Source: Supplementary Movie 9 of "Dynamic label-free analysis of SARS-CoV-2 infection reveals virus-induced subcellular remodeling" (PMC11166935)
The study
The authors film living cultured cells by holotomographic microscopy, which maps refractive index without any label, and use machine learning to detect cells and organelles and follow them during SARS-CoV-2 infection.

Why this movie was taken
It is one of five representative movies of human U2OS cells expressing the ACE2 receptor and infected with the Wuhan strain ("W" in the frame); other movies show uninfected and other comparison conditions. Right panel: refractive index signal alone, in grey. Left panel: the same field with computed masks overlaid: nuclei cyan, nucleoli magenta, mitochondria red, lipid droplets green; the white outlines are presumably the cell masks. The colours are software predictions, not fluorescent stains. Images are maximum projections from -2 to +6 µm around focus. The analysis used one image every 12 min; the printed clock runs from 00h00 to 36h00. Imaging is said to start about 3 h after adding virus; whether the clock counts from infection or from the start of filming is not stated. Scale bar 20 µm.

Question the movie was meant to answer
Do the cells and their nuclei, nucleoli, mitochondria and lipid droplets change in shape, number or position over time after the virus is added, and if so how and when?

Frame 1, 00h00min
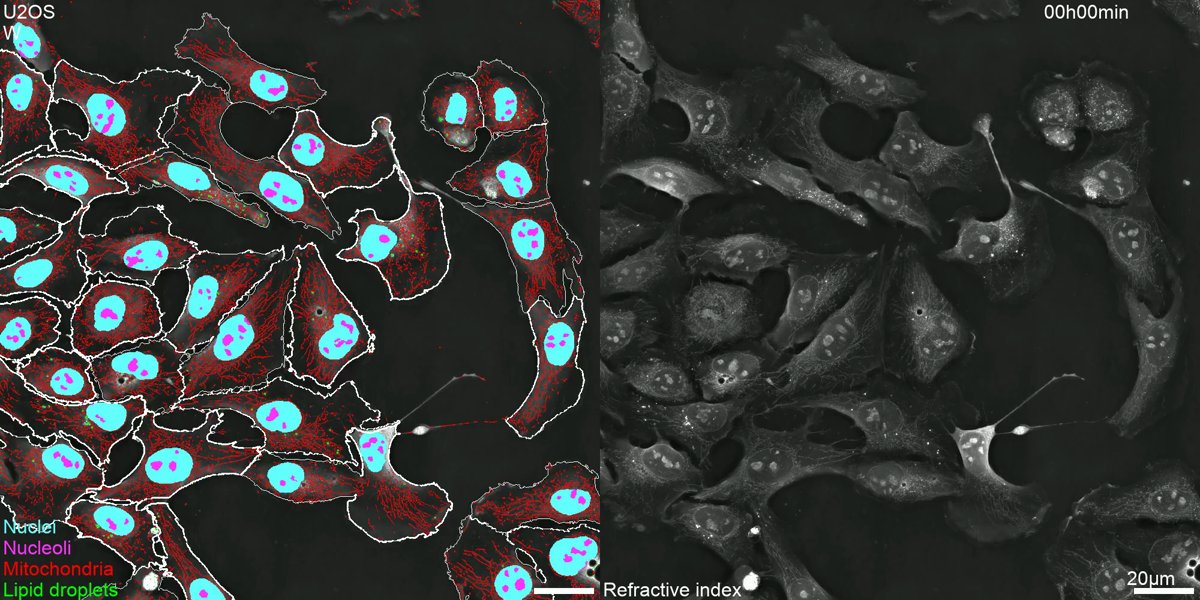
These are U2OS cells, a human osteosarcoma line, made infectable by ACE2, the receptor that the SARS-CoV-2 spike binds. Each cell divides its work among compartments that differ in refractive index: nucleoli, dense with RNA and protein, build ribosomes inside the nucleus; mitochondria supply ATP and antiviral signalling; lipid droplets store neutral lipid. In other work, the virus remodels ER membranes into replication compartments, draws on host lipid, and puts spike on the cell surface, where it can fuse neighbours into syncytia. The movie asks which of these changes become visible, and when.

At this point the cells still look largely healthy, so any infection has not visibly altered their architecture. Most are flat, well spread and separately outlined, with one smooth oval nucleus holding a few compact nucleoli. Mitochondria form threads radiating from around the nucleus to the periphery, probably along microtubules. Lipid droplets are sparse, except in one slender cell where they cluster along its tail. Long thin tails suggest migrating cells that are retracting their rear, and two compact adjoining cells may be recent daughters. A few cells already hold a round, low-index vacuole beside the nucleus. No multinucleate syncytium is evident, which gives a baseline for later fusion.

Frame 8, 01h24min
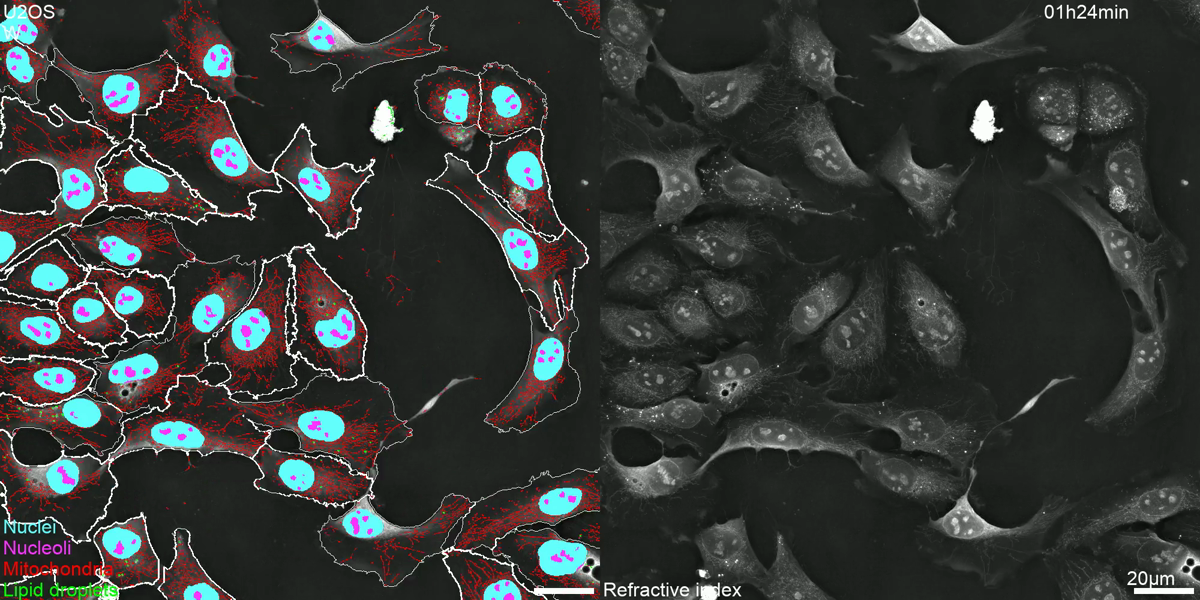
Growth and death now run side by side in a population that otherwise keeps its earlier architecture. One cell completes mitosis: by 00h12 it has drawn in its edges around a dense metaphase plate, at 00h24 it is a smooth sphere whose chromosomes have separated into two bands, and by 00h36 it has split in two. In other work, mitotic rounding reflects cortical actomyosin tension and swelling pressure, and nucleoli disassemble as ribosomal gene transcription stops. The daughters respread, and their small nuclei rebuild nucleoli, so ribosome production has probably resumed. One outline encloses both at first, but a boundary lies between them by 01h24: they are sisters, not a syncytium.

The long-tailed cell beside the gap does the opposite. It contracts by 00h48, then by 01h00 has recoiled to its tail's anchored tip as a shrunken, very dense, lobed mass, leaving thin fibres behind. This looks like apoptotic blebbing, probably with loss of adhesion; one early death cannot be assigned to the virus.

Elsewhere mitochondria remain threadlike and cells keep migrating, so no general infection effect is visible.

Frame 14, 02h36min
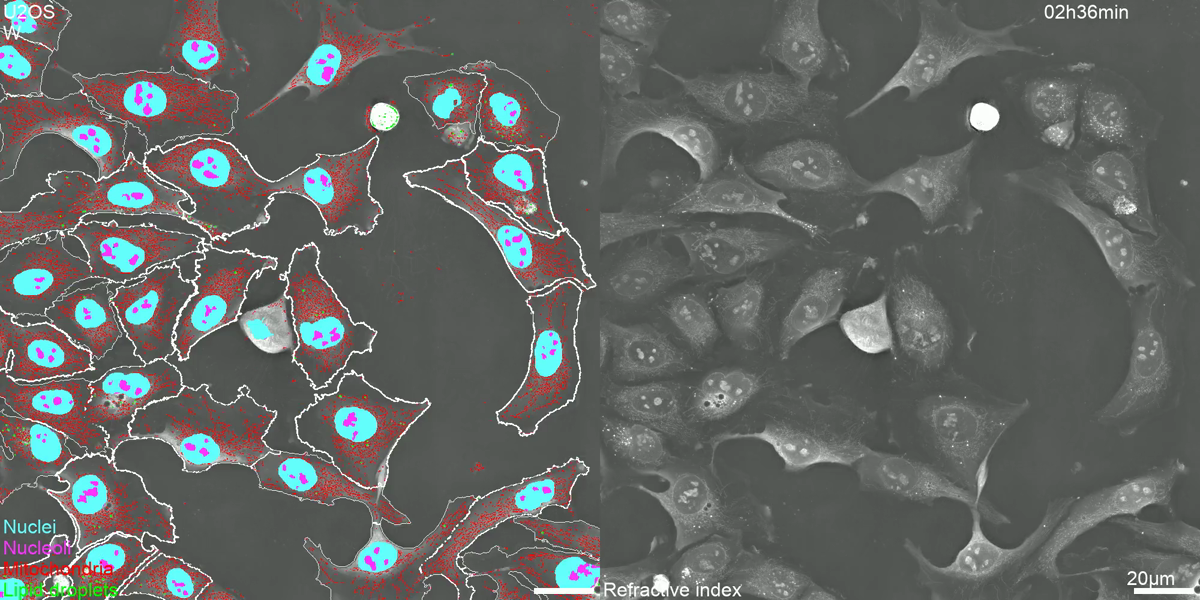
Two more cells enter division in this interval. At the lower edge a cell is a dense sphere at 01h36, two spheres at 01h48 and already flattening by 02h00. A second cell, wedged between two neighbours, is rounding up and probably about to divide: it is still broadly spread at 02h12, has pulled in its lower sheet by 02h24, and by 02h36 is a compact, dense body with no nucleoli detected. The speed and the nucleolar loss fit mitotic entry, but without a visible split yet, death remains possible. The earlier daughters have spread further and lie in separate outlines, supporting completed division.

The dying cell stays lobed until about 02h12, then becomes a single small, very dense sphere. Its blebs have probably collapsed or merged as cortical contractions faded, and it has not respread.

Mitochondria are mapped as dots rather than threads in nearly every cell at 02h36, but threads persist at 02h24 and the background brightens in this same frame, so an imaging shift is likelier than sudden fission. Nucleoli and nuclei otherwise look intact, and no cells have fused, so infection still leaves no clear signature.

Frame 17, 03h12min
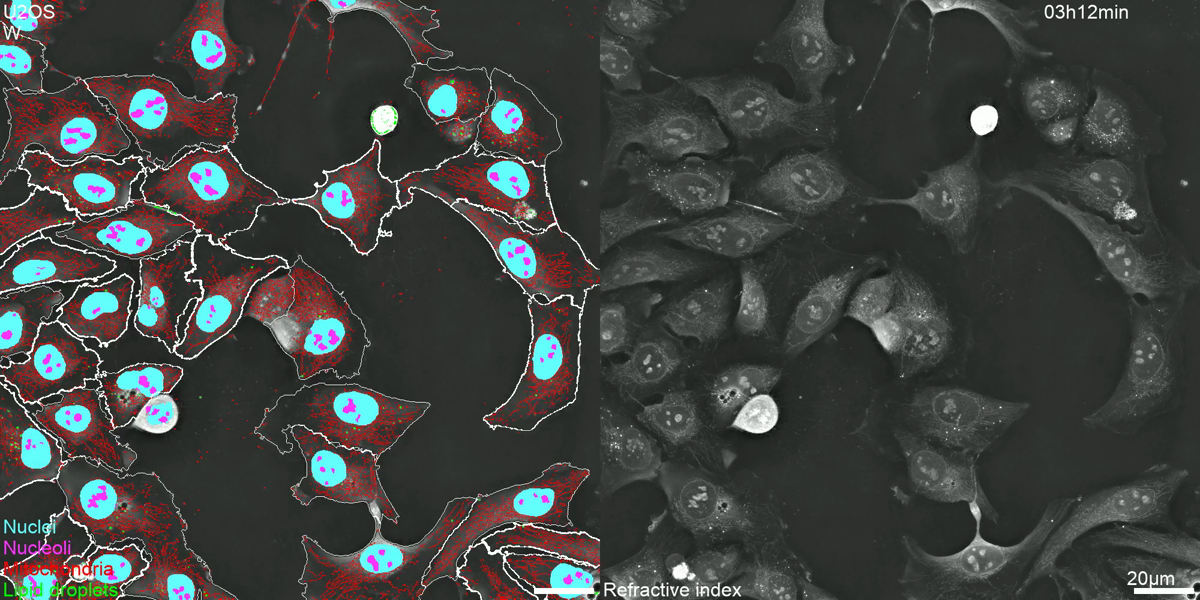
The cell suspected of entering mitosis has now divided, ruling out the alternative of death. It is a smooth sphere with a dense inner band, probably the metaphase plate, at 02h48, is cleaved in two by 03h00, and its daughters are flattening by 03h12. Their nuclei are not yet mapped, so nuclear reassembly cannot be judged. One outline encloses them with their neighbour, but visible boundaries argue against fusion.

A second cell, beside the vacuolated one, follows abruptly. It is still spread at 03h00, with a nucleus and compact nucleoli, then within 12 min recoils about 20 µm into a dense ball. Irregular dense material, probably condensing chromosomes, fills its centre and no nuclear rim is visible, so early mitosis is the likeliest reading, although no plate or cleavage is seen yet and lost adhesion or early death is not excluded.

The uppermost cell pulls its body away from its tails, leaving taut retraction fibres as it migrates out of view. Mitochondria are threadlike again by 02h48, supporting an imaging cause for the earlier dots. There is still no shared infection signature.

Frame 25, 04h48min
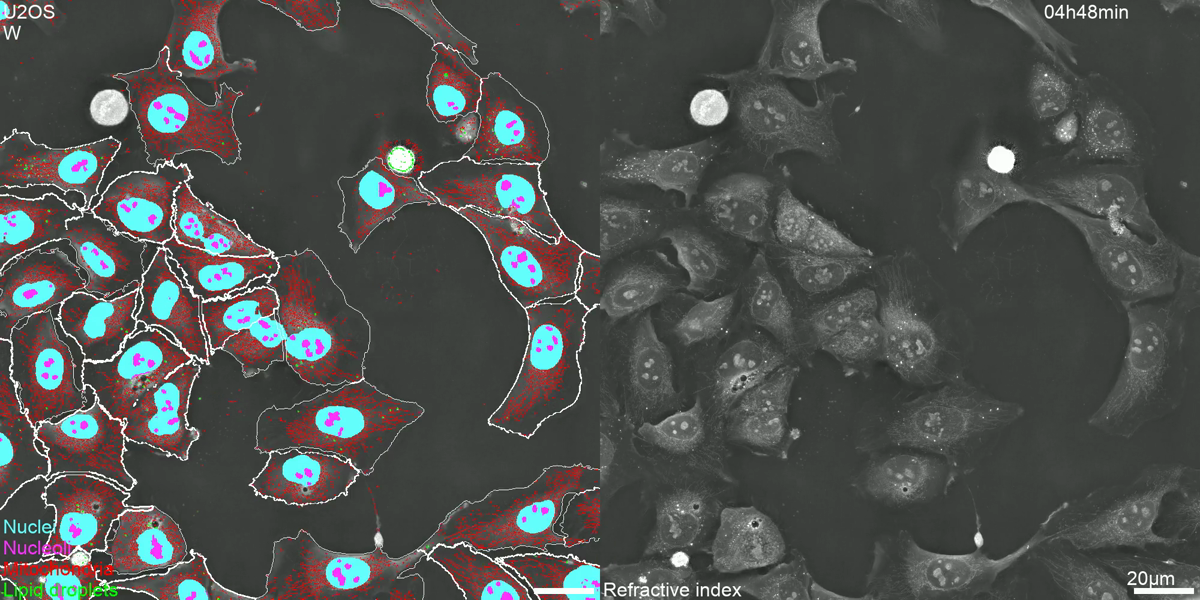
Proliferation dominates this interval, which argues that virus has not yet broadly blocked the cell cycle. The ball beside the vacuolated cell was mitotic: it shows a straight chromosome plate at 03h24 and is two spheres by 03h36, and its daughters flatten together, with a paired nuclear mask by 04h24. Seen only at the end, this two-lobed mask could pass for a binucleate cell, but the cleavage makes it two sisters. A large flat cell contracts by 03h48, becomes a dense diamond with a central bar, probably its aligned chromosomes, at 04h00, and is cleaved by 04h12. By 04h48 its daughters are flattening, with small nuclei and mapped nucleoli. A second cell, near the upper edge, balls up within one 12 min step between 04h24 and 04h36 and stays smooth and round, probably in mitosis.

The software maps the mitotic bar as nucleus and nucleolus, so those masks alone do not show interphase.

The 03h00 daughters have regained nuclei and nucleoli. One cell migrates off its neighbour, its tail thinning to a beaded strand. Mitochondria stay threadlike, and no fusion can be established.

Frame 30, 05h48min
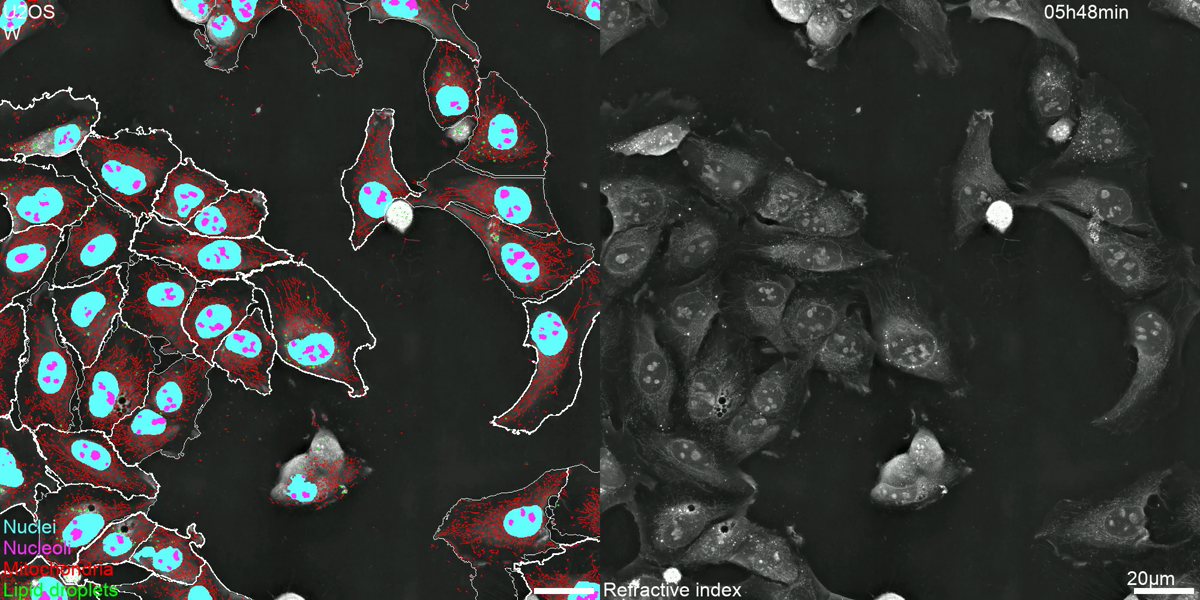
Cell division still outruns any visible infection damage, with at least two more cells completing mitosis. Near the lower edge, a vacuole-bearing cell rounds around a dense bar, probably its chromosome plate, by 05h00. It cleaves by 05h12, and its daughters regain mapped nuclei by 05h36. The vacuole appears in one daughter, so this compartment did not prevent division. The upper cell of the isolated pair contracts by 05h00, stays spherical through 05h24, and is two spheres by 05h36, flattening against its neighbour by 05h48. The round cell near the top shifts as its flat neighbour retracts; a divided pair there probably comes from it, though crowding obscures lineage.

Beside the vacuolated cell, the sisters born at 03h36 resolve into two nuclei, often with a boundary between, as completed division predicts. Other close pairs also separate, arguing against syncytia. One slender cell at the colony's upper margin becomes compact and dense by 05h48, but its nucleus remains mapped; mitotic entry, detachment and early death all remain possible. Mitochondria elsewhere stay threadlike.

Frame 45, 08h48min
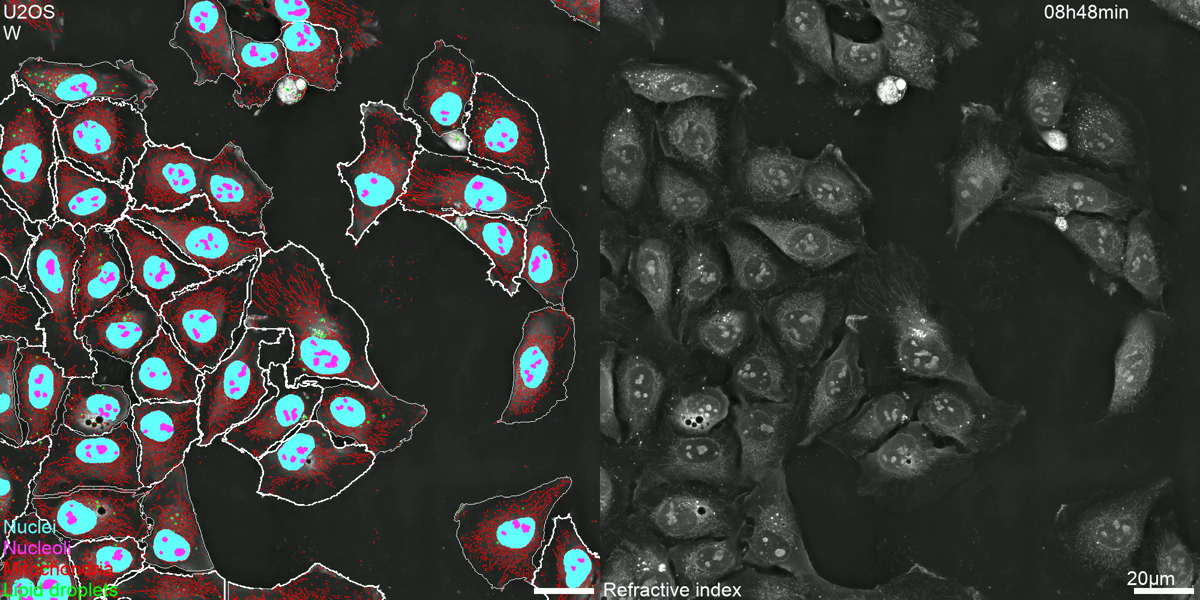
Infected cells are still dividing, but lipid storage and vacuolation now become worth following. The long-vacuolated cell is a dense mitotic sphere at 06h24 and two daughters with mapped nuclei by 06h48. A cell in the right-hand chain shows a dense irregular plate at 06h36 and is two bodies joined by a bridge at 06h48. One vacuolated daughter inherits the vacuoles; instead of spreading like its sister, it is compact and dense at 08h48, with several vacuoles crowding its nucleus. Vacuoles therefore permitted mitosis, though this daughter may be stressed.

The large marginal cell holds its fan of mitochondrial threads while bright lipid droplets gather beside its nucleus, and several neighbours gain smaller clusters. In other work SARS-CoV-2 promotes lipid storage [PMC7773323], but crowding or general stress could do the same.

The isolated group flattens into three cells by 06h24 and joins the colony as the margins spread together. The compact cell at the upper margin also respreads, ruling out early death. The old dead sphere comes loose and has left its neighbour by 08h12; a dense, lobed body appears against the upper cells in that same frame, so it is probably the drifted corpse rather than a new death. Fusion remains unseen.

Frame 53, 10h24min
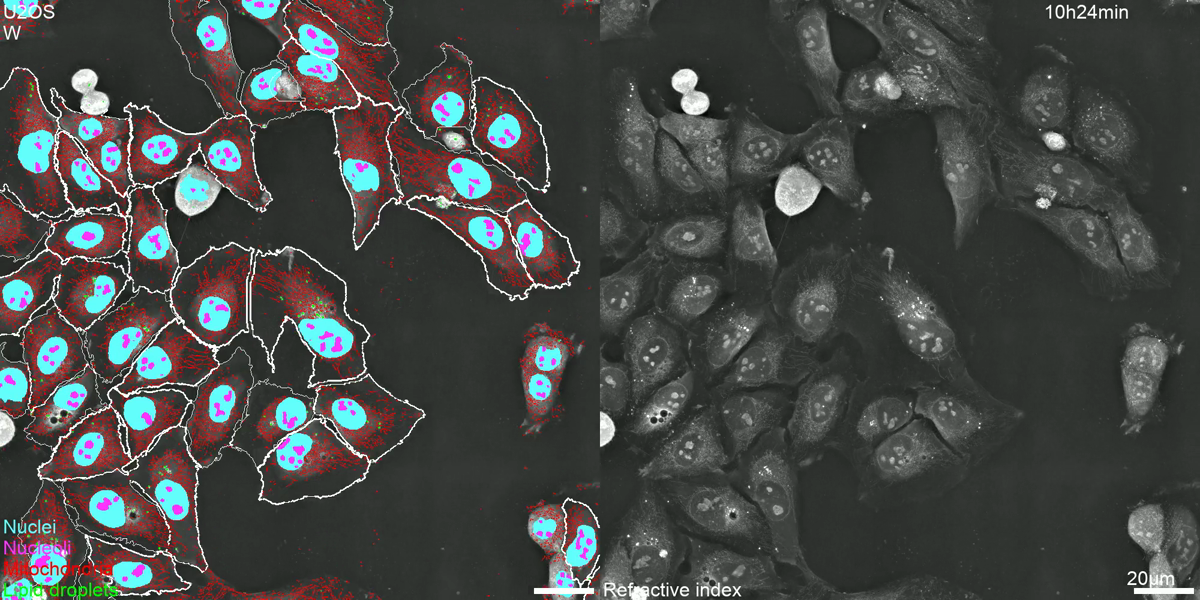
The population enters a burst of mitosis, so virus has still not broadly stopped the cell cycle. Four cells round and cleave: the isolated cell by 09h24, then one at the lower margin and one in the upper colony by 09h48, and the slender upper-margin cell by 10h24. Dense central bars, probably metaphase plates, precede several cleavages. The isolated daughters draw together and respread under one outline, with two nuclei and mapped nucleoli by 10h24. This pair could pass for a syncytium, but its history makes them sisters. A broad colony cell becomes a dense sphere between 10h12 and 10h24, still tethered by a retraction fibre, probably entering mitosis.

The compact vacuolated daughter spreads again with its vacuoles intact, weakening my suggestion of stress. The lipid-rich marginal cell narrows its sheet, but its droplets stay beside the nucleus without a clear increase. The dense body near the upper cells settles against one and loses density, perhaps through engulfment or leakage. Interphase mitochondria remain threadlike, and no fusion is evident.

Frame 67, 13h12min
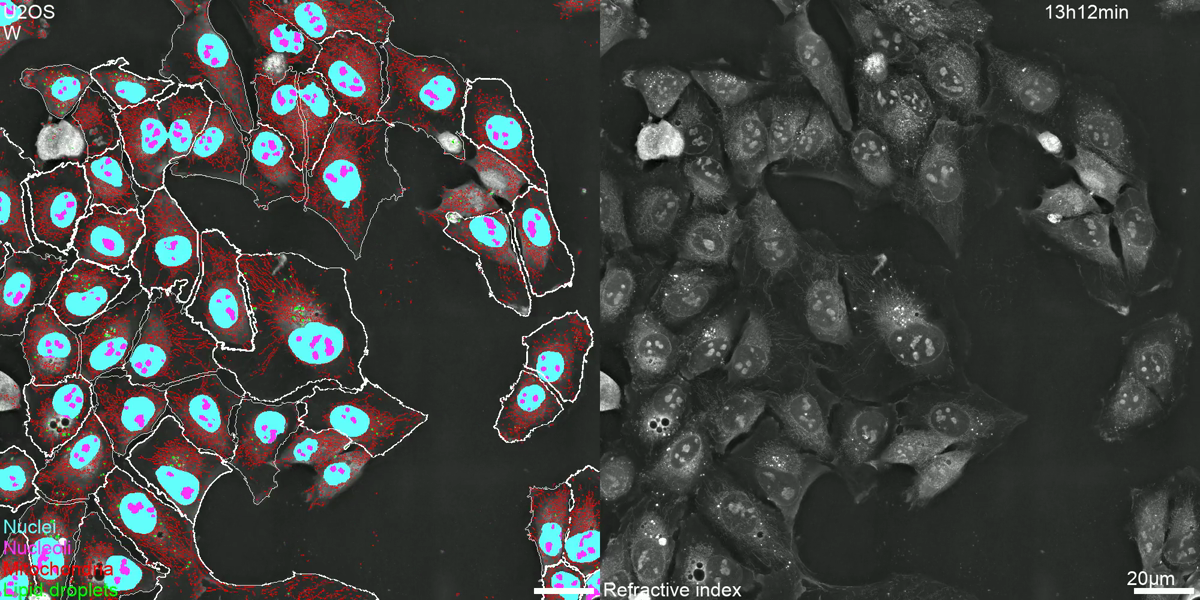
The cells are still completing mitosis, so infection, if widespread, has not yet blocked the cell cycle. The tethered sphere was indeed mitotic: by 10h48 it is two spheres joined by a thin bridge, and by 11h24 its daughters have flattened and regained mapped nuclei and nucleoli. After 12h12 three more cells divide: a large upper-colony cell and one at the lower margin are paired spheres by 12h48, while a cell in the upper-right group is still rounded then and cleaved by 13h12. The isolated pair settles into two outlined cells, supporting sisters over a syncytium. One upper-colony daughter's nucleus abuts an unrelated neighbour's, but crowding is likelier than fusion.

The lipid-rich marginal cell re-extends its sheet with mitochondrial threads fanning into it. Small low-index vacuoles now sit among its perinuclear droplets, and a few neighbours look similarly granular. Infection could cause this endomembrane change, but so could stress or normal endocytic traffic.

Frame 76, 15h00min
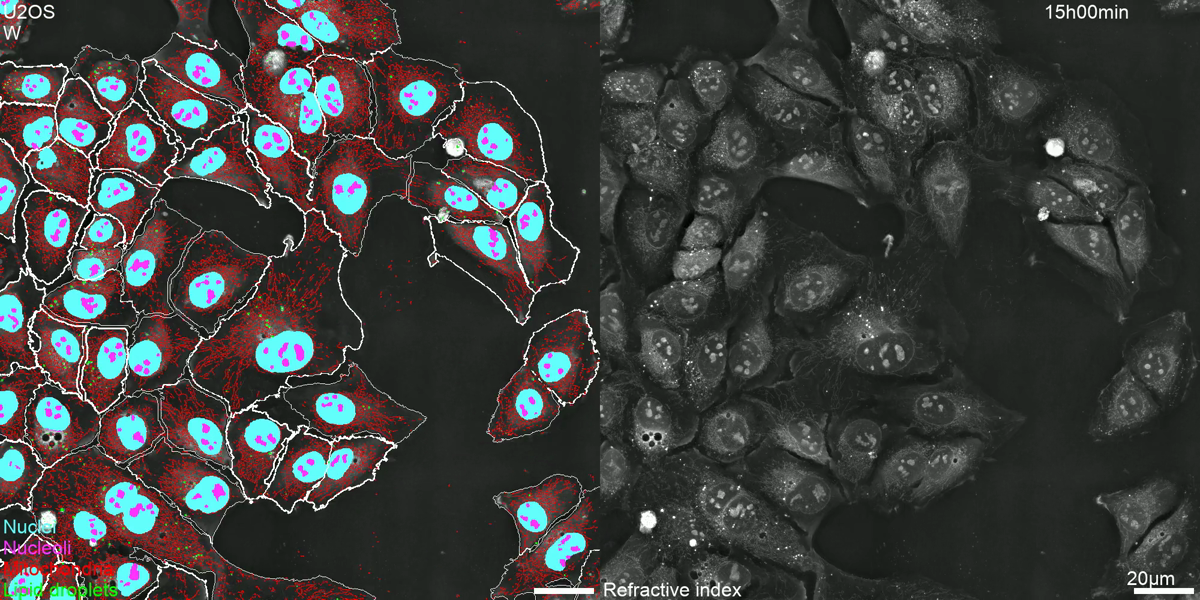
The first credible cell-cell fusions appear at two sites while mitosis continues. Near the lower edge, two nuclei in separate cells at 13h36 share one outline by 13h48, the boundary between them fades, and by about 14h30 they abut. In the upper colony, two neighbours outlined separately at 13h00 share an outline by 13h24, and a third nucleus tightens against them around granular cytoplasm, though an outline still crosses there at 15h00. Neither lower cell arose from a visible division here, so a syncytium is likely, although an overlap or missed boundary is possible. In other work, surface spike engages ACE2 on neighbours and drives their fusion [PMC10507024]; microtubule motors probably gather the nuclei.

Birth and fusion can follow within an hour. A cell at the lower edge cleaves at 14h00; one daughter flattens, is still outlined at 14h36, and by 14h48 shares the lower syncytium's outline, its nucleus moving toward the first two. The compact dense body beside it was there before that cleavage, so it is older debris, not a dying daughter.

The upper-colony daughter that abutted a neighbour at 13h12 is separated by a cleft again, so that contact was crowding. The dividing cells of 13h12 respread and regain mapped nuclei. A left-colony cell is cleaving at 14h24, and its daughters have nucleoli by 15h00. Mitochondria elsewhere stay threadlike.

